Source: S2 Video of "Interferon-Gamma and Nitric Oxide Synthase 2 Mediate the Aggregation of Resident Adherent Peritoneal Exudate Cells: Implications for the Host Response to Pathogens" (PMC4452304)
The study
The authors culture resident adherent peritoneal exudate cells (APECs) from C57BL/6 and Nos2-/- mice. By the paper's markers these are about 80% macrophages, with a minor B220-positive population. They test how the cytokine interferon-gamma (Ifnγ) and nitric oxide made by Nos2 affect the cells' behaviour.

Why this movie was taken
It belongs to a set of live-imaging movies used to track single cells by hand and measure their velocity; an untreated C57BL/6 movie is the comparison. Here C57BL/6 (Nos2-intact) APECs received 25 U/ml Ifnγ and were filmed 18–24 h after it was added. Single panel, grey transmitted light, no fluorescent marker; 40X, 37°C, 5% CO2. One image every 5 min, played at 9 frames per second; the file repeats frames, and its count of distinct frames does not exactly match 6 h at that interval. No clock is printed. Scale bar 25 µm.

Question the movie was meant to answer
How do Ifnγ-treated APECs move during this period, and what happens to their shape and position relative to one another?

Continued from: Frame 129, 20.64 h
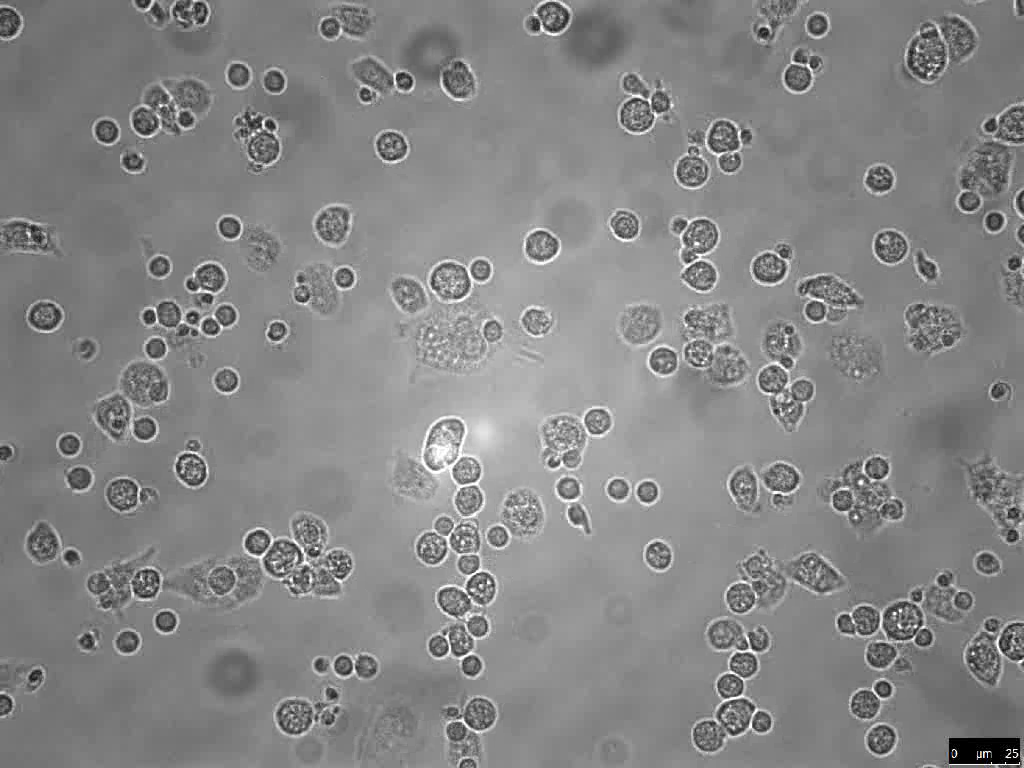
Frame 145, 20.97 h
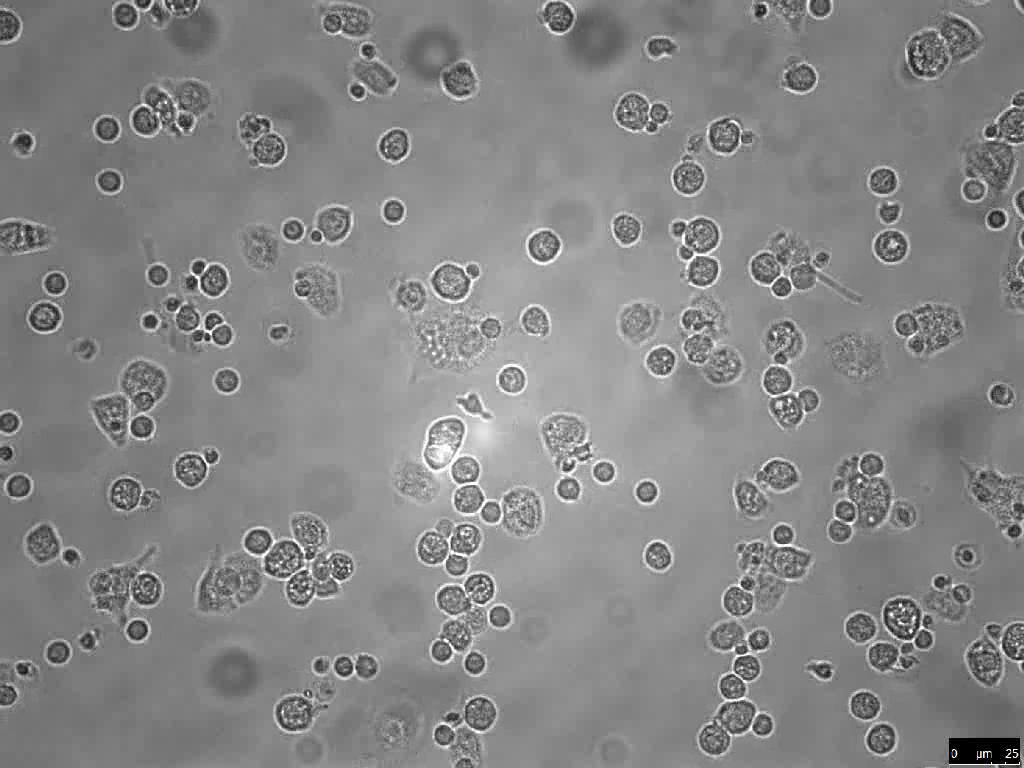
The small elongated cell now strengthens the case for active amoeboid migration, if I have followed it correctly. It shortens into a bean shape and nearly pauses from 20.74 to 20.87 h, then re-extends and turns from its earlier course, passing between the granular cell and the bright cell with a thin tail. It covers roughly 60 µm in 20 minutes. That stop, reshape and turn suggests it rebuilds its actin-rich front, which passive drift would not readily produce.

Two other small cells probably die. One beside the flat granular cell on the right and one standing free nearby lose their bright, smooth outlines between about 20.72 and 20.95 h; each becomes a small dark core inside a pale halo. A condensed nucleus in a swollen, leaky cell would look like this, but no death marker is present.

The right-hand spindle, presumably a macrophage, shows a modest advance: it stretches by 20.80 h, then its body gathers among round neighbours, leaving a thin, straight process. New protrusion probably pulled the body forward while the rear stayed anchored.

The upper-chain beads pack tightly against their neighbour by 20.91 h while their area shrinks, so either fragments are being lost or some are being taken up; uptake remains unproven.

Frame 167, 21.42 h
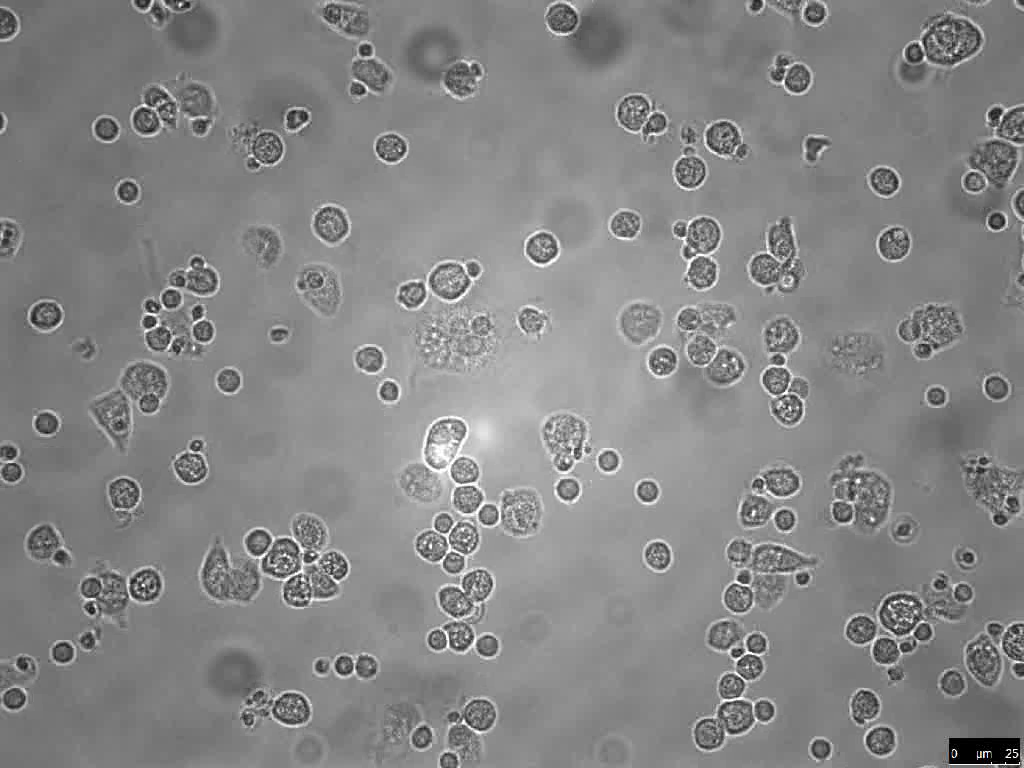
Small cells now show repeated reshaping, which adds to the case for active motility. The elongated cell near the bright cell, if tracked correctly, rounds by 21.05 h, re-elongates at 21.20 h, then shortens and touches a round cell before the two separate. The round cell itself travels about 50 µm past the bright cell, so drift may carry both. Near the upper right, another small cell leaves its place between two round cells, stretches by 21.11 h and ends curved about 35 µm away while those cells barely move, which better fits crawling.

Presumed macrophages still remodel locally. The right-hand spindle loses its straight process by 21.20 h, then one cell in that group elongates in a new direction, probably a repolarization. A granular cell in the right-hand column tapers by 21.11 h and stays so.

Two touching granular cells at the upper right come to share one outline; overlap, engulfment or fusion could explain this.

The upper-chain beads have become sparse, so I dismissed dispersal too soon.

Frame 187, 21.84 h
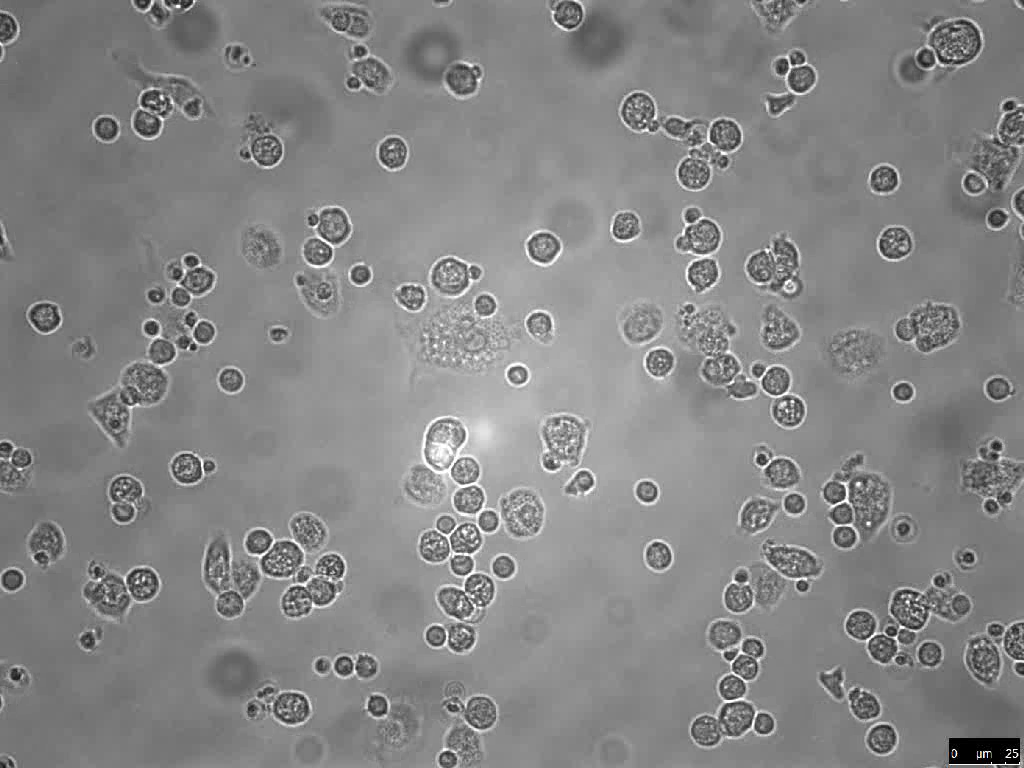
Active reshaping and passive transport continue side by side. One smooth round cell leaves the area beside a granular macrophage-like cell and travels about 45 µm without showing a front. Two others leave their places near the very flat cell on roughly similar headings, and one probably ends against a large round cell. This fits drift. By contrast, the round cell below the same granular cell becomes irregular at 21.69 h, then tapers with little travel, suggesting its cortex and actin are reorganizing.

Presumed macrophages elongate and contract independently. In the upper-left group, one stretches into a long spindle from about 21.69 h, probably through new protrusion and adhesion. The right-hand spindle shortens into a thick oval after 21.69 h. Its round end-partner becomes lobed and is no longer distinct; overlap, departure or engulfment could explain this.

In the row of round cells, the flat granular cell broadens as a round neighbour overlaps it and another gives way to small bodies. Fragmentation is possible, but neither death nor uptake is established.

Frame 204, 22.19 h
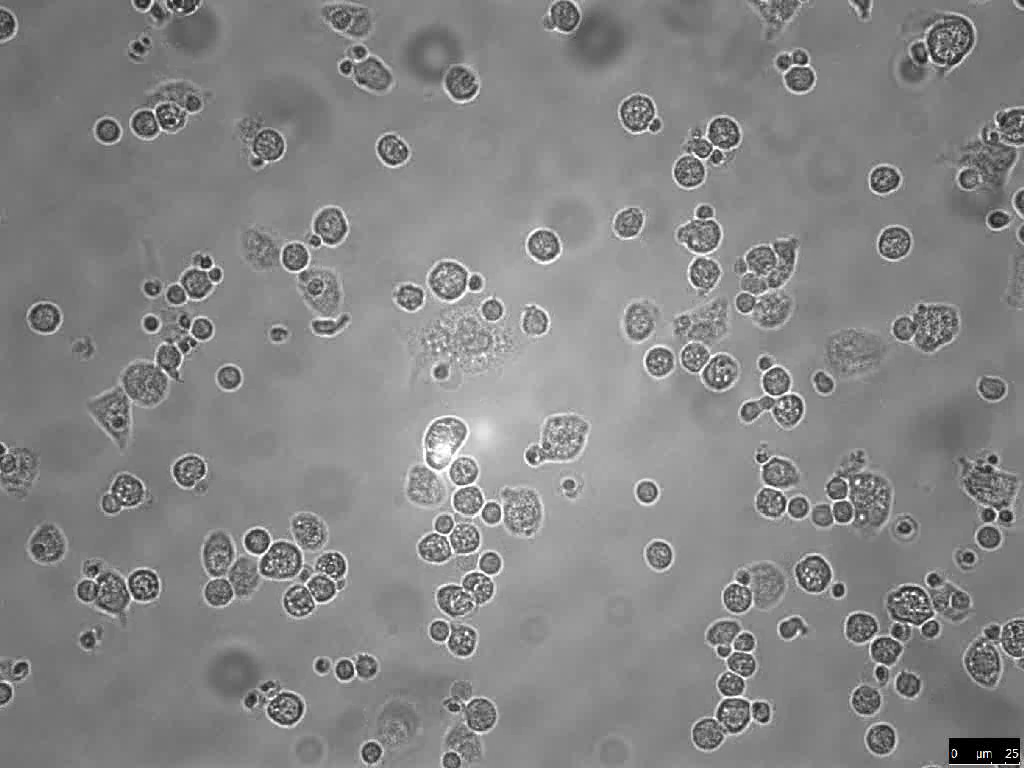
Small cells are crawling as well as drifting. A smooth round cell beside the tapered granular cell on the left elongates by 22.06 h, then moves along that cell to its far end, a path of roughly 30 µm, and curves there. A round outline therefore does not rule out active motility. The pointed small cell at the upper right covers about 45 µm to the field edge, changing shape on the way, which also suggests actin-driven crawling.

Among presumed macrophages, contraction now prevails locally. The upper-left spindle draws in its long process by about 22.00 h, the right-hand spindle rounds up progressively, and a tapered cell in the right-hand column rounds after 22.12 h.

The small tapered cell below the granular macrophage-like cell abruptly becomes a dark core with a pale halo by 22.06 h and stays so. Death is likely, so its earlier tapering need not have been preparation to move.

The round cell overlapping the flat granular one slides to its margin, arguing against engulfment.

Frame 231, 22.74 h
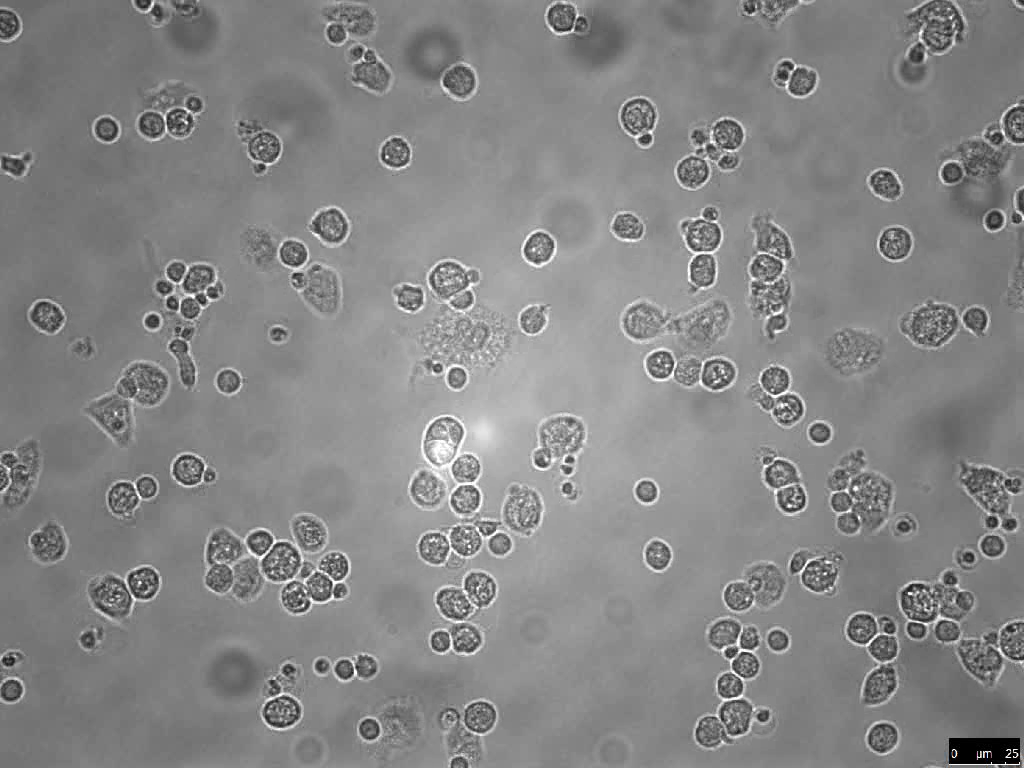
Active crawling is now clearest in the small cells. The bean-shaped cell at the lower right, if tracked correctly, elongates, passes along a flat-and-round pair, turns and reaches a large granular cell by 22.45 h, a path of about 50 µm. It remains touching that cell, so some contacts last at least 17 minutes. On the left, another slender cell covers close to 70 µm from about 22.43 h, switching between rod, tailed and round forms. Its reshaping suggests renewed actin-driven fronts, yet it runs on the shared heading, so a common direction does not by itself prove passive drift.

Presumed macrophages contact one another by protruding, without moving their bodies far. The oval cell in the right-centre group and its flat granular neighbour taper toward each other and meet at a narrow bridge by 22.74 h; fusion is not shown. Nearby, the right-hand spindle group rearranges into a column, while a round cell in the lower right becomes tapered around the small dark-cored body it touches and partly covers it by 22.74 h. This could be an attempt at engulfment.

A small cell at the foot of the right-hand column also turns into a dark core with a pale halo at about 22.45 h. The earlier one stays unchanged in place, strengthening the case for death.

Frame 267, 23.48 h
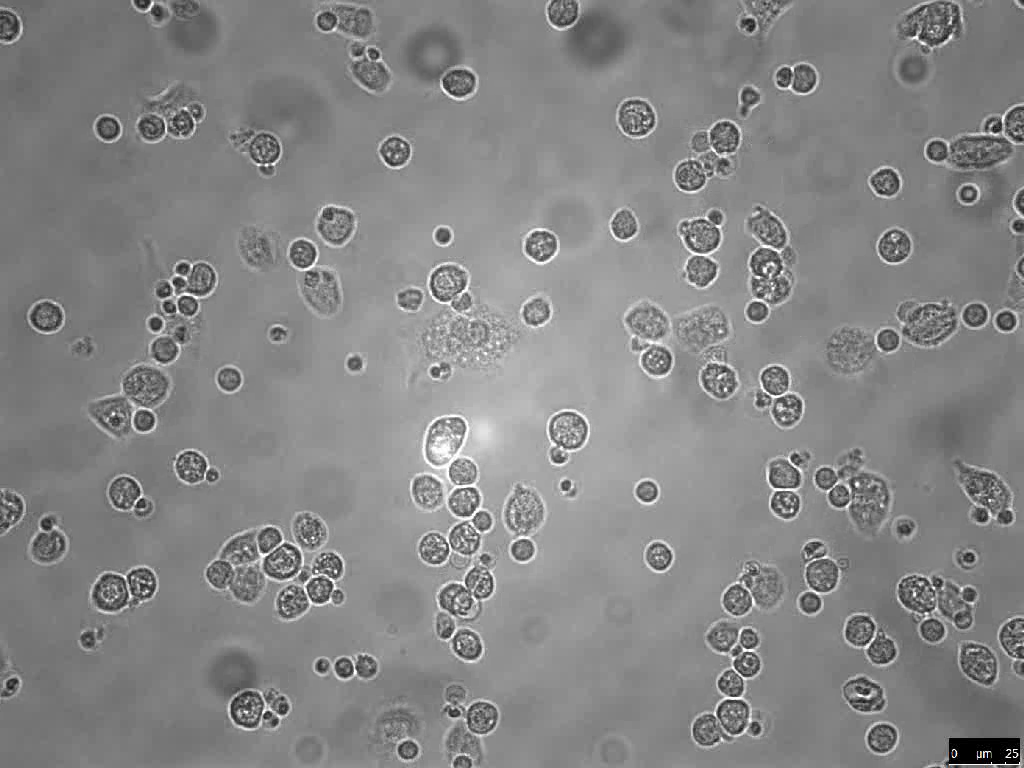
A presumed macrophage probably engulfs a dead cell. In the lower right, the granular cell that had partly covered its dark-cored neighbour first lets it slip back outside by 22.91 h, with the two still touching. At 23.36 h its margin curves around the body, and by 23.42 h the body lies within the cell's outline in a large, pale space. It is still inside at 23.48 h after the host has changed shape and pulled away, which fits a fresh phagosome better than simple overlap.

Small round cells again travel along shared headings. Two follow near-parallel paths past the right-centre groups, roughly 50 and 70 µm in about 30 minutes, and slow as they reach larger cells: one stops against the right-hand column, the other between the very flat cell and its large granular neighbour. Drift ending in weak adhesion fits. Another small cell touches that column at 23.11 h, becomes dumbbell-shaped as it leaves by 23.24 h, then moves on as a round cell, which suggests active actin remodelling.

Among presumed macrophages, the narrow bridge opens by 22.87 h, so that contact was transient, not fusion. Contraction dominates elsewhere: the granular cell above the earlier dark-cored one rounds up, and a flat upper-right cell compacts into a spindle. The column's top cell shortens, then re-extends by 23.48 h.

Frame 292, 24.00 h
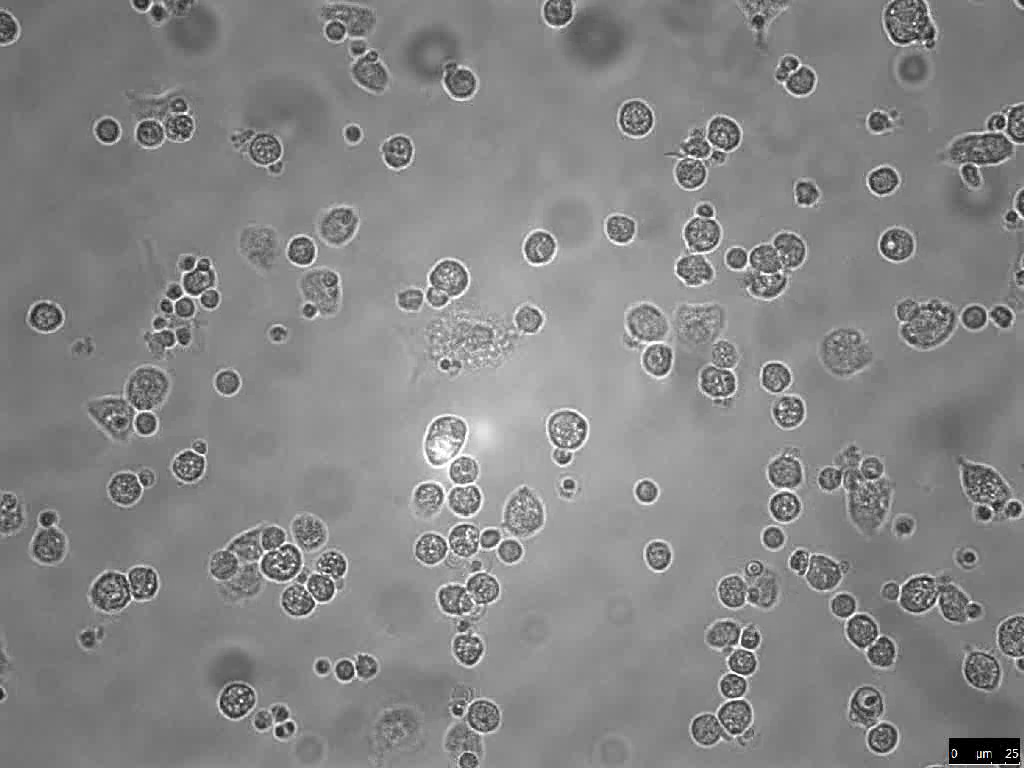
Contacts remain temporary at the end of the filming. The round cell I thought had stopped by weak adhesion beside the very flat granular cell stays only until 23.65 h, then travels about 65 µm and ends angular. Another small cell, starting far away, covers roughly 50 µm on a similar heading, passing a larger round cell. Shared drift fits, but the angular shape suggests an active cortex too. At the far upper right, the round partner of the large granular spindle turns lumpy by 23.73 h and detaches, while another small cell becomes bean-shaped as it touches that spindle.

The granular cell in the lower right keeps the dark body it took up inside a pale vacuole to 24.00 h, while its own outline rounds and lengthens. The body moves with the cell, which supports true uptake, although digestion cannot be seen. Other presumed macrophages mostly contract in place: the right-hand column's top cell loses its taper by 23.73 h and the column packs into a cluster, while a ruffled cell at the upper edge rounds up.

By 24 h the large cells have mainly reshaped locally, while small cells have moved between them. One treated field, with no report of Nos2 or nitric oxide, cannot credit either behaviour to Ifnγ or nitric oxide.

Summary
Resident peritoneal macrophages hold the substrate through adhesions and reshape by balancing actin-driven protrusion against cortical contraction. In this culture, 18 h or more after Ifnγ, most large granular cells, presumably macrophages, stayed near their starting places: large round ones that could be followed for most of the film ended a median of about 5 µm from where they began. They spread, tapered or rounded independently: one shortened to an oval by 18.91 h, re-extended by 19.20 h, rounded just before 20.00 h and spread again by 20.06 h. By 24.00 h several formerly flat cells were compact, although flat ones remained.

Small cells, of uncertain type, were mixed. Some barely moved. Many round ones travelled tens of micrometres on one shared heading: of 84 tracked small-cell paths longer than 25 µm, 71 pointed into the same quarter, which fits drift with weak attachment. A few became slender, turned and reversed, as early as 19.1–20.6 h and clearly at 20.64–20.97 h, which suggests amoeboid crawling. Some crawlers also ran on the shared heading, so a directional cue is not excluded.

Contacts formed and broke throughout. A few cells broke into persistent beads or became dark-cored bodies, suggesting death, and one granular cell probably engulfed such a body between 23.36 and 23.42 h. Nitric oxide was not measured.

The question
The movie answers this partly. The large cells mostly remodelled in place with little net travel, while many small cells moved between them, by drift, crawling or both. Comparing 18.00 and 24.00 h, several spread cells became rounder and some groups packed closer, including the lower-left cluster and the right-hand column. Many isolated cells and small groups kept their places, so there was no field-wide aggregation. Shape change was often reversible, and contacts were often brief (20.35, 22.87 and 23.65 h).

In the untreated movie, and in the Ifnγ-treated Nos2-/- movie, more cells look elongated or spread, and neither the untreated C57BL/6 nor the untreated Nos2-/- movie shows one dominant heading. This is compatible with Ifnγ and Nos2 favouring rounder, less spread cells, but it compares one field each, with different focus, and no nitric oxide was measured. The shared heading may belong to this dish rather than to the treatment. Rates are also uncertain: the file holds 106 distinct images, and a companion movie prints a clock of 2.5 min per image rather than 5 min. Identity could not always be confirmed between images.

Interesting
1. Small cells accumulated around the faint, elongated cell on the left, from a few at 18.00 h to a compact group by 21.84 h that persisted at 24.00 h. This could be adhesive trapping, attraction or cell breakdown. I am fairly sure of the accumulation, unsure of the cause. Test: B220 and F4/80 labelling, integrin or ICAM-1 blockade, and beads to measure flow.

2. Two touching granular cells at the upper right, still separate at 21.30 h, shared one outline from about 21.36 h, and one large body was visible at 24.00 h. Fusion, engulfment or departure of one cell could explain this; my confidence in fusion is low. Test: mix cells carrying two different dyes, with nuclear and membrane labels.

3. Small cells turned into dark cores with pale halos at about 20.8–20.95 h (two), 22.06 h and 22.45 h. Several stayed uncleared to 24.00 h, while a similar body in the lower right was partly covered, released and then probably engulfed, and lay in a vacuole to the end. Death is moderately likely and this one uptake fairly likely. Whether clearance is slow in general, or depends on nitric oxide, is unknown. Test: annexin V, a membrane-impermeant dye and a phagosomal pH reporter, comparing Nos2-/- cells and a Nos2 inhibitor.

